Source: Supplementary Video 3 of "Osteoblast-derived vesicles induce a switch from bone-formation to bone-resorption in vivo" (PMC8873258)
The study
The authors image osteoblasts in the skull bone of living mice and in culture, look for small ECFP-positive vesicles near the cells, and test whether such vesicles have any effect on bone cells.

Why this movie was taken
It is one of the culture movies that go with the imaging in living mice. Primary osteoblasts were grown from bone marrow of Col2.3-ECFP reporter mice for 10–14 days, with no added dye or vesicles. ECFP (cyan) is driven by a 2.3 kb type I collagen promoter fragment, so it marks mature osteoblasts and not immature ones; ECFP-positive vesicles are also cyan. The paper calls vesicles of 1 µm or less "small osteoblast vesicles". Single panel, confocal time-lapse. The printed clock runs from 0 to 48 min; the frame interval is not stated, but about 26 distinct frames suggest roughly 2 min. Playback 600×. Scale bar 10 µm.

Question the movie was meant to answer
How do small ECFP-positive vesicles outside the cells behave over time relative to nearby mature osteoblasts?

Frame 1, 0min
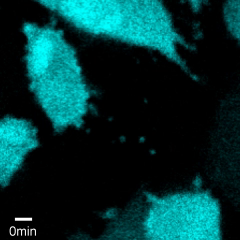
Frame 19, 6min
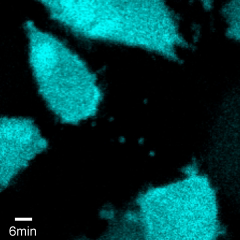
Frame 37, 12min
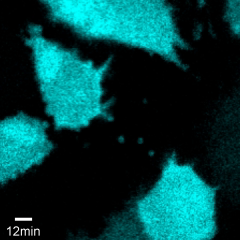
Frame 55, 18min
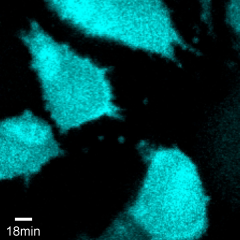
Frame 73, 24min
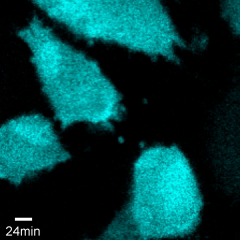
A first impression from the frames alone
Puncta sit like beads in a row and may be migrasomes or retraction-fibre beads rather than freely secreted vesicles. Seen: several puncta of similar apparent size (about 2-3 µm, blur included) stay within about 1 µm of their sites until a cell arrives. At 18 min the newly visible punctum and the third and second prominent puncta lie almost on one line, about 12 µm apart each. A much fainter speck lies further along the same side at about 12-18 min. Known: migrating cells leave retraction fibres bearing anchored vesicles up to a few µm wide (migrasomes), and stretched membrane tubes can break into spaced beads. Inference: the puncta could be the trail of a cell that crossed the gap earlier. This would explain their anchorage, their size above the 1 µm cutoff and their position between motile osteoblasts. Two equal intervals may be chance, and no fibre is visible.

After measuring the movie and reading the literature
Bone-cell beads: left behind, not a bead string
Five of nine small glowing blobs between cultured bone-forming cells stay put until a cell arrives, and a sister movie shows two small blobs staying where a cell edge pulled away, but the apparent straight row is a one-frame coincidence.

The first reader proposed that ECFP-positive puncta between osteoblasts are beads along an invisible retraction fibre. The decisive tests (membrane or TSPAN4 marker, unclipped imaging, earlier recording) cannot be run on this file. The one origin test possible in this movie came out against: ground vacated by cells held no more puncta than never-covered ground (0.13 against 0.17 per 1000 px).

What is real: in 17 distinct 3-min frames, 5 of 9 early puncta stay within 0.5-1.5 um of their sites, by the video's bar, until a cell touches them. Four do not: two fainter ones and one at the cell edge shift 3-5 um, and one is seen once. The bright puncta are overtaken rather than travelling.

What fails is the row. The punctum completing it is in 1 of 17 frames, and the third member had already been displaced 3.5 um by the lower cell. At the start the three bright puncta bend by 49 degrees. Random placement of five points gives as straight and even a triple in 7% of single frames, seven points in 22%. No link is visible, but the clipped black level and a failed control line make that inconclusive. Published swellings on tubes form at random places, so regular spacing is not a useful signature.

The sister movie is more informative. In Video 2, 2 of 3 tracked small beads, from two cells, lie where a spike of a retreating osteoblast had been and then stay put while the cell withdraws; the third bead was never under a cell. A larger fragment also separates and stays, but it changes shape and may be a small cell. Fig. 1i presents the first bead as a released vesicle with an outward track; by eye its panels match 18, 24 and 30 min, and the bead occupies the shoulder-spike site, not the arrowed bump. Fig. 1j draws uptake of a punctum that the fits show still over 0-9 min as the cell advances. Leaving-behind is therefore seen in Video 2; for Video 3 it is inference.

Migrasome is not a justified name: no marker, no fibre, and added PKH particles also sit still until contacted, so settled secreted vesicles remain a serious rival. In Fig. S1 CD63-EGFP particles are drawn moving in another cell line. Size cannot decide, because video and figure bars disagree about twofold.

Attached vesicles left by retracting marrow stromal cells and absorbed by passing cells are already published. What is left is a small osteoblast case and a caution about reading cell motion as vesicle motion.

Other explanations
1) Secreted or budded vesicles settled and stuck to matrix or plastic (about 30%). For: stationary, round; PKH particles added from the medium in Videos 4 and 5 also sit still until contacted, so anchorage does not tell origin. Against: no arrival of P1-P5 seen, but the movie starts too late to see it.
2) Cell debris or apoptotic fragments (about 15%). For: variable sizes, large fragment in Video 2. Against: no dying cell noticed in frame.
3) Tips of out-of-focus or sub-threshold protrusions (about 10%), notably the one-frame punctum and the puncta that moved near cell edges. For: clipped black level, protrusions changing faster than 3 min. Against for P1 and P5: constant position far from cells.
4) Pearled single tube with regular spacing (below 5%). Against: 49-deg bend at 0 min, one-frame member, alignment null. The lack of a visible link is weak evidence because of clipping.
5) Hot pixels or repeated frames: excluded; puncta vary between the 17 distinct frames and are displaced on contact.

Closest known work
Nearest: PMC9926842 (opened): human bone-marrow stromal cells leave migrasomes on retraction fibres after migration or membrane retraction; cell-free ones accumulate, and leukaemic cells take them up. Same: attached vesicles up to 3 um left by retraction and absorbed by a passing cell. Differs: fibres and markers shown, human MSCs. Left as new: only that in Video 2 two small beads of Col2.3-ECFP osteoblasts stay where a cell edge retreated, one of them shown in print as a released vesicle.
PMC8873258 (source, opened in passages): same puncta, read as secreted or captured SOVs.
PMC11473597 (review, opened): migrasomes 0.5-3 um, detached and left behind; beads-on-string retractosomes only 50-250 nm, a poor fit to these beads.
PMC9950420 (opened): tension-driven swellings form at random places on tubes and can move, so even spacing is not a required signature.
PMC6759523 (opened): osteoblast/osteocyte live imaging; passages found gave no vesicle deposition.
PMC12476934 (abstract only): irradiated BMSC migrasomes and osteogenesis.
No hit in checks specifically shows migrasomes left by osteoblasts; the search covers titles and abstracts only.

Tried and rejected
Fibre search by time-averaged line profiles: nothing above random lines, but clipped black level and the positive-control line missed the spike, so inconclusive. Alignment and spacing against random triples: not unusual after frame choice. Puncta on vacated against never-covered ground in Video 3: no enrichment, against the retraction origin; weak because puncta are recounted every frame. Absolute size and the 1-um cutoff: abandoned because of the scale conflict. 'All puncta are stationary': rejected, 4 of 9 are not.

